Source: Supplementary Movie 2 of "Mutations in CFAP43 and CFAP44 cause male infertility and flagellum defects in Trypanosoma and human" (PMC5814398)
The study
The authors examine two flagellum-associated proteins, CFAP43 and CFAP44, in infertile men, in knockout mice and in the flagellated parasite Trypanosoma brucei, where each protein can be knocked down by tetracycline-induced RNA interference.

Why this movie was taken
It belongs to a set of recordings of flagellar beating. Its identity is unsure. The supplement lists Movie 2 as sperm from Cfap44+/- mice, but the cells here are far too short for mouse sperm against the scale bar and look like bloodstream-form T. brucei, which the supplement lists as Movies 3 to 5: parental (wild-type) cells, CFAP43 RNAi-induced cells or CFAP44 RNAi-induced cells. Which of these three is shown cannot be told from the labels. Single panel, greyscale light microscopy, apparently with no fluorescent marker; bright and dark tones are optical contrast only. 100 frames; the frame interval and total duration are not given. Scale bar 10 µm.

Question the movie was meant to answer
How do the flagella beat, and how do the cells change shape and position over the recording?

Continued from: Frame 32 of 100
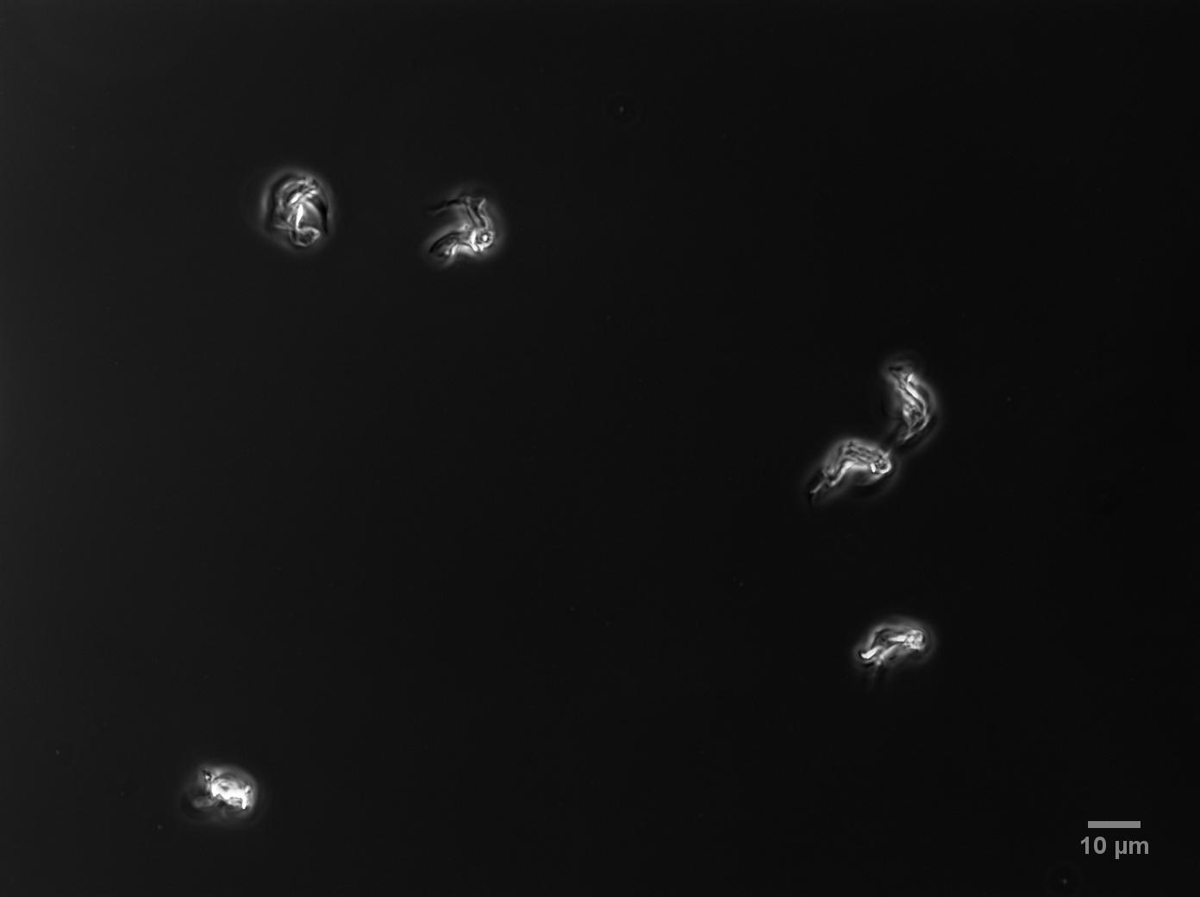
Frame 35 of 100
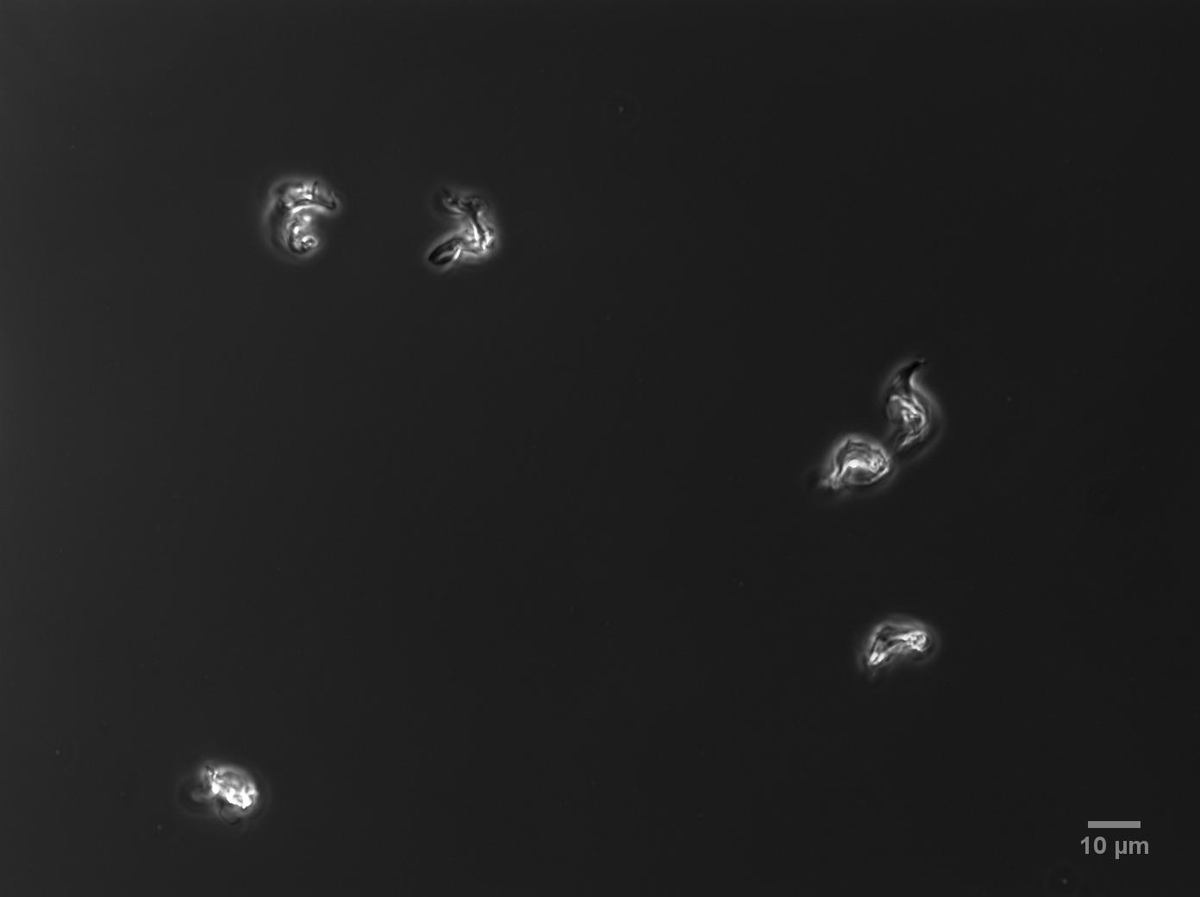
The flagella are still driving large bends, and the ring-like cell opens. Over three frames its crossing strands resolve into a thick C with a clear gap between its ends, so it was curled rather than round. A short process also stands out from the outer edge near one end, apart from the end itself, so the curled body probably bears more than one flagellum.

In the upper joined cell, a fine filament bows far out along the inner side at 33, forming a closed arc against the body while the cell's own tip is visible beyond it, and a smaller arc persists at 34 and 35. It is probably a second flagellum partly free of the body, or a lifted body edge, not the tip folded back. The tapered end then points away and hooks to the opposite side, restoring the S shape. Such a quick reversal fits dyneins switching sides on the axoneme, but leaves wave direction unresolved. Its partner instead draws in: the outstretched end drops, then blurs and shortens, probably tilting out of focus, while the body rounds. The two cells still bend independently, and the link holds.

The elongated cell refolds one limb while the other stays nearly fixed, perhaps its stiffer posterior or a point stuck to the glass. No cell travels.

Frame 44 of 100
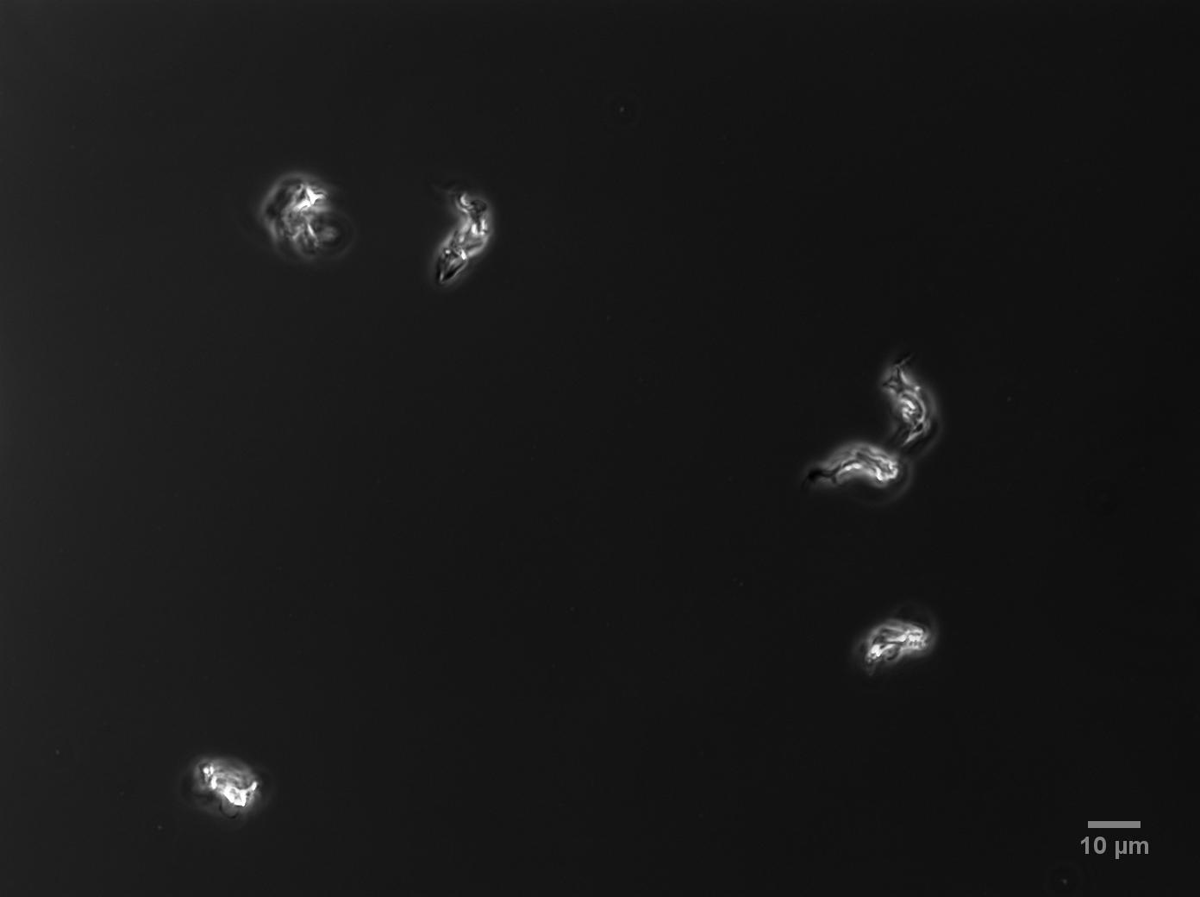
The flagella of the lower joined cell first tighten its bend and then reverse it, turning a compact curl into a nearly straight body with an outstretched tip. By frame 38 the thin end is tucked beneath the rounded body. One frame later it is split, one point outward and one inward, while the body is still tightly arched, and the arch then opens progressively to the current frame. A bend running from tip to base would give this order, but with two tips at this end the movement cannot be assigned to one flagellum. Opening alone takes about six frames, so the four-to-six-frame rhythm suggested earlier is not a steady beat period.

The compact cell now shows most clearly that it has several ends. A fine thread, about as thin as a flagellum, beats beneath it at 34 to 39 and again at 42 to 44, while a thick arm bends at the opposite end.

The elongated cell folds into a C and then extends, with both limbs changing direction, so neither looks rigidly stuck along its length. The ring-like cell's opening was temporary: after a forked end at 37 to 39 it re-forms a rounded tangle, part of it blurred. The lone arched cell flicks out two processes around 40 and 41. The pair's link holds and no cell travels.

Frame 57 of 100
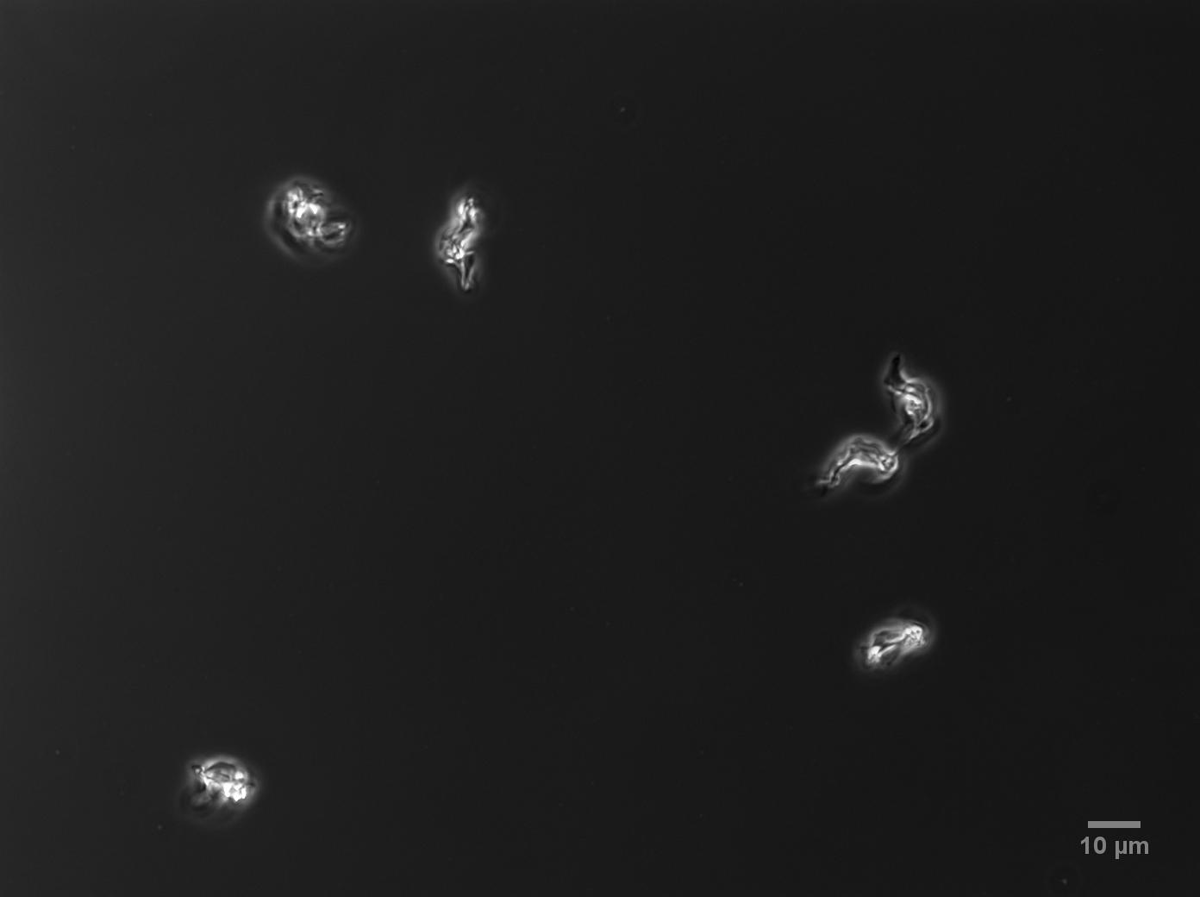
The lower joined cell's flagella now hold one bend for longer than they take to switch. Its thin end drops from outstretched to slanting by frame 46 and stays there through about frame 53, although its two points, separate at 45 and 49, keep hooking and straightening. It extends again at 55 and is back down by 57, with a kink near the tip. This uneven timing suggests irregular switching of dynein activity, or faster beats that the sampling misses. The body arch deepens and flattens along with the tip, with no visible order, so the weak hint of tip-to-base travel gains no support.

The upper partner's thin end hooks aside, spreads into two points at 53, and straightens while its partner's bend holds, further evidence that the two cells bend independently. A thin strand still bridges the pair. The elongated cell swings its lower limb from slanting to nearly in line with its body, again showing that this end is not rigidly stuck. The ring-like cell stays rounded while a fine, strongly curved process waves over its edge at 51 to 56, probably a flagellar tip. No cell swims away, so bending still yields little propulsion, whether because of tethering or an ineffective beat.

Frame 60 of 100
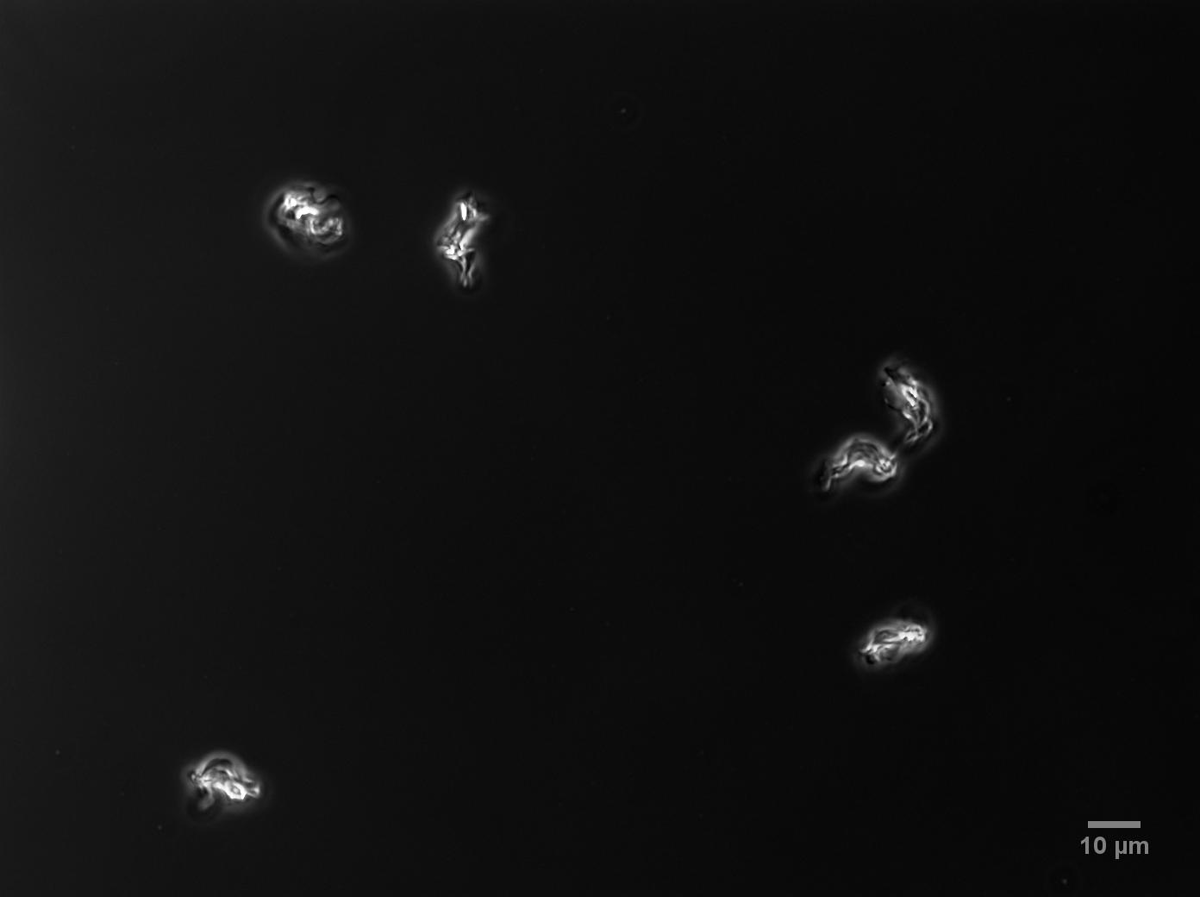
The joined cells' flagella keep bending their free ends while the thick bodies mostly hold their arches. The upper cell's tapered tip swings from one side to the other by frame 58, then shortens at 60 as it folds or tilts out of focus. The dimming field may exaggerate that loss. Meanwhile the thin arc along the inner side of its body bows out again, clearest at 59, when the free tip is visible beyond it. It recurs in the same place and changes shape independently of the tip, so it is probably a second flagellum partly free of the body; a lifted edge of the body remains possible.

The lower cell's tip straightens, forms a small loop at 59, and then turns down as the arch becomes slightly steeper. Tip before body fits tip-to-base travel, but one sequence this small is weak support. The link persists.

The lone arched cell changes little, and the elongated cell's upper end splays sideways while its lower limb holds. None of the cells travels, so active bending still produces no visible propulsion.

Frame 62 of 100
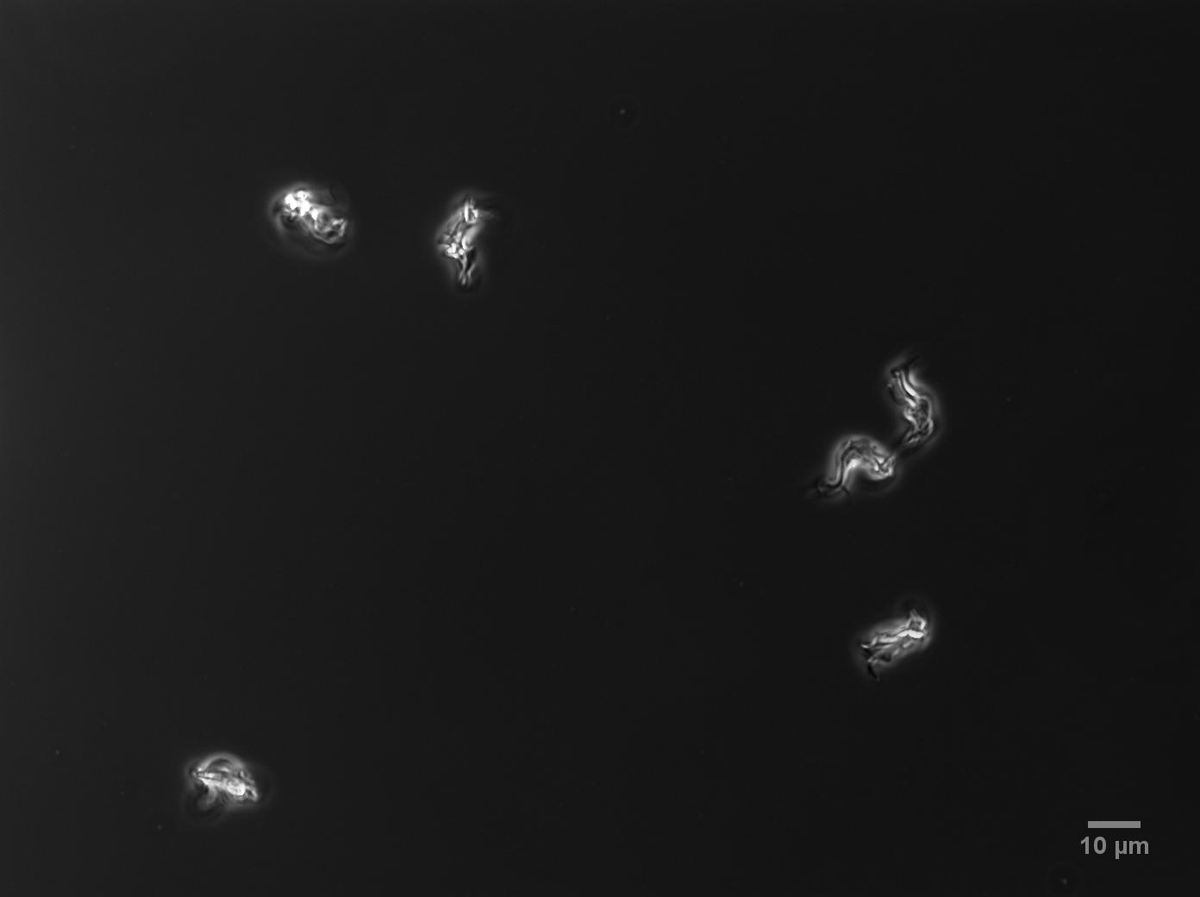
The flagella bend the joined cells into clearer S shapes, with opposing curves along one body, as expected when dyneins on opposite sides of the axoneme are active at different points along its length. The lower cell's free end kicks outward at 61 with its last part hooked down. By 62 the end is plainly forked: a longer tip points sideways and a short process points back toward the body's inner side, while the arch behind them steepens. With two tips here, the lost hook says nothing about whether a bend ran tip to base.

The upper partner's broad body narrows, and its tapered tip reappears, hooked outward. The thin arc along its inner side shortens but remains visible at 62, so it is a lasting structure rather than an effect of one roll.

The solitary cell nearest the pair puts out a fine process at 61, probably a flagellar tip, which is shorter at 62, and its thick end raises a small point on the opposite side. The ring-like cell flattens into a narrower oblong. The pair's link holds, and no cell travels.

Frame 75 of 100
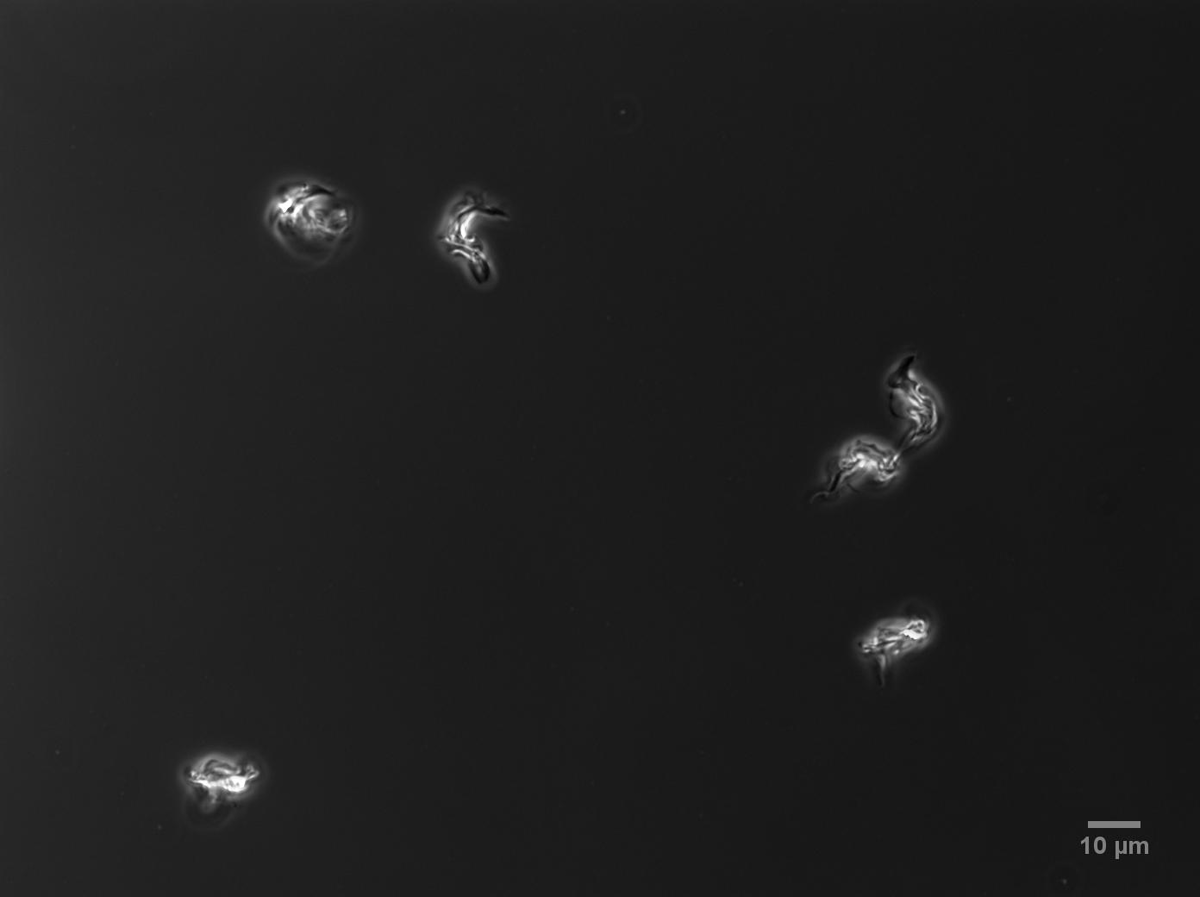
The elongated cell's flagella drive a slow, ordered bend. The body is nearly straight at frame 69; its upper end then swings outward by 71 while the lower limb holds, and the lower limb slants the same way by 73, leaving a deep C. A fine process projects from the upper end at 73. If that is a flagellar tip, the order fits a bend passing from tip to base, though rolling or faster, unsampled beats could mimic it. At 70 two strands lie at this end, so more than one flagellum may contribute.

The ring-like cell's flattening was temporary: it rounds up again by 66 to 69 with blurred, nested arcs, then a thin process sweeps across its edge at 72 and 73, probably a flagellar tip.

The upper joined cell's tip hooks to one side around 66 to 69, then to the other by 73, while its partner's body rounds up over a slanting tip by 75, with a second faint process beside it. Their link persists. The cell nearest them extends a thin process again, but none travels, so shape change still far exceeds propulsion.

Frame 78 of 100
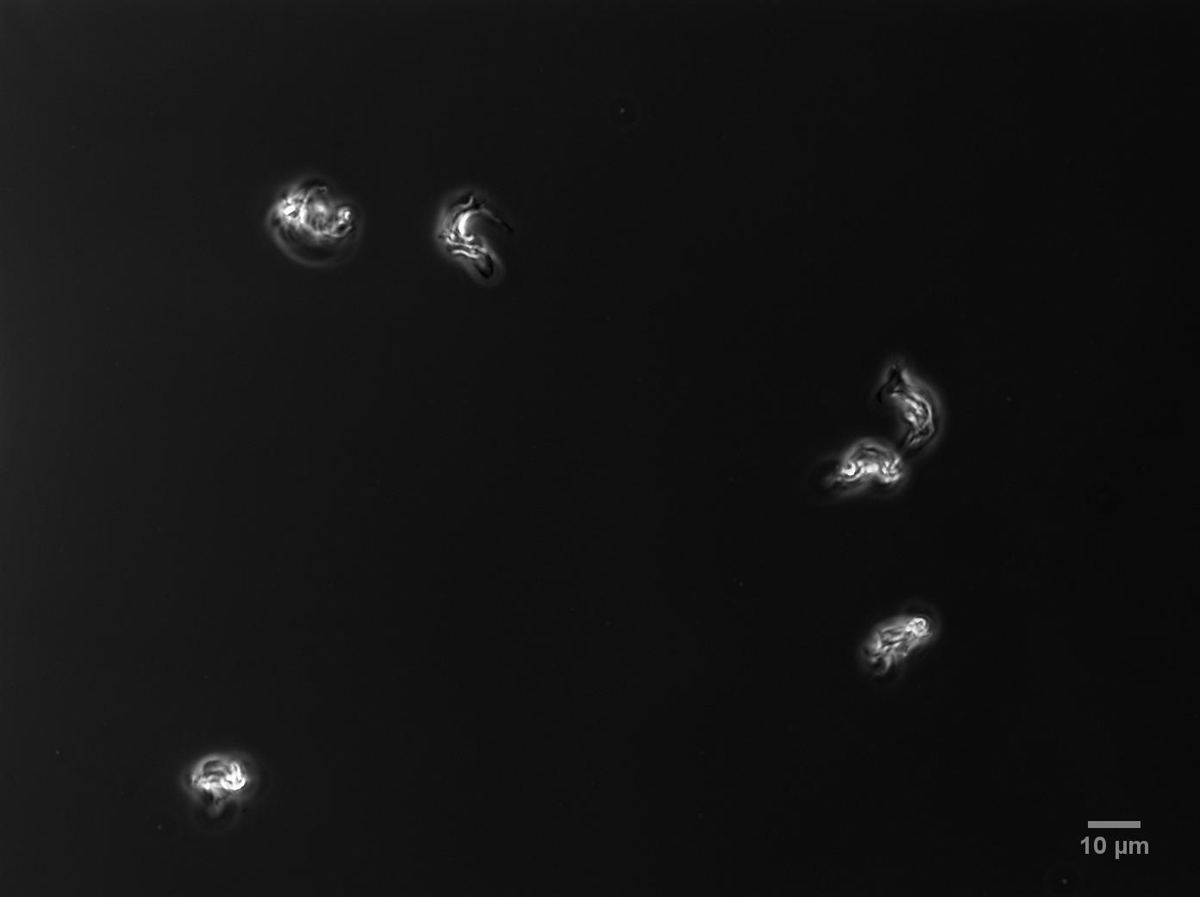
The flagella now mainly move the cells' thin ends, while the thicker bodies hold their bends. The elongated cell keeps the deep C it formed by frame 73, yet its upper end flicks repeatedly, appearing as a fine curved process, then broad, and finally thin and drooping. Small distal bends therefore seem to ride on a longer-lived body curve. They may die out before reaching the stiffer body, or complete beats may pass between frames; either way, the slow C need not represent one beat.

The lower joined cell curls its slanting end into a loop at 76, then draws it toward the body, where it blurs, probably tilting out of focus. Its partner's tip hooks inward at 77 and looks blunter by 78. The two remain together.

The ring-like cell lifts a thin hooked process at 76, tucks it back, and opens a gap between two bright ends, which shows it is curled but not how many flagella it carries. The cell nearest the pair folds its process underneath. The compact cell's arm, sharp at 76, blurs at 77 and 78 as it swings out of focus, so its apparent rounding is not a change of the whole body. None travels.

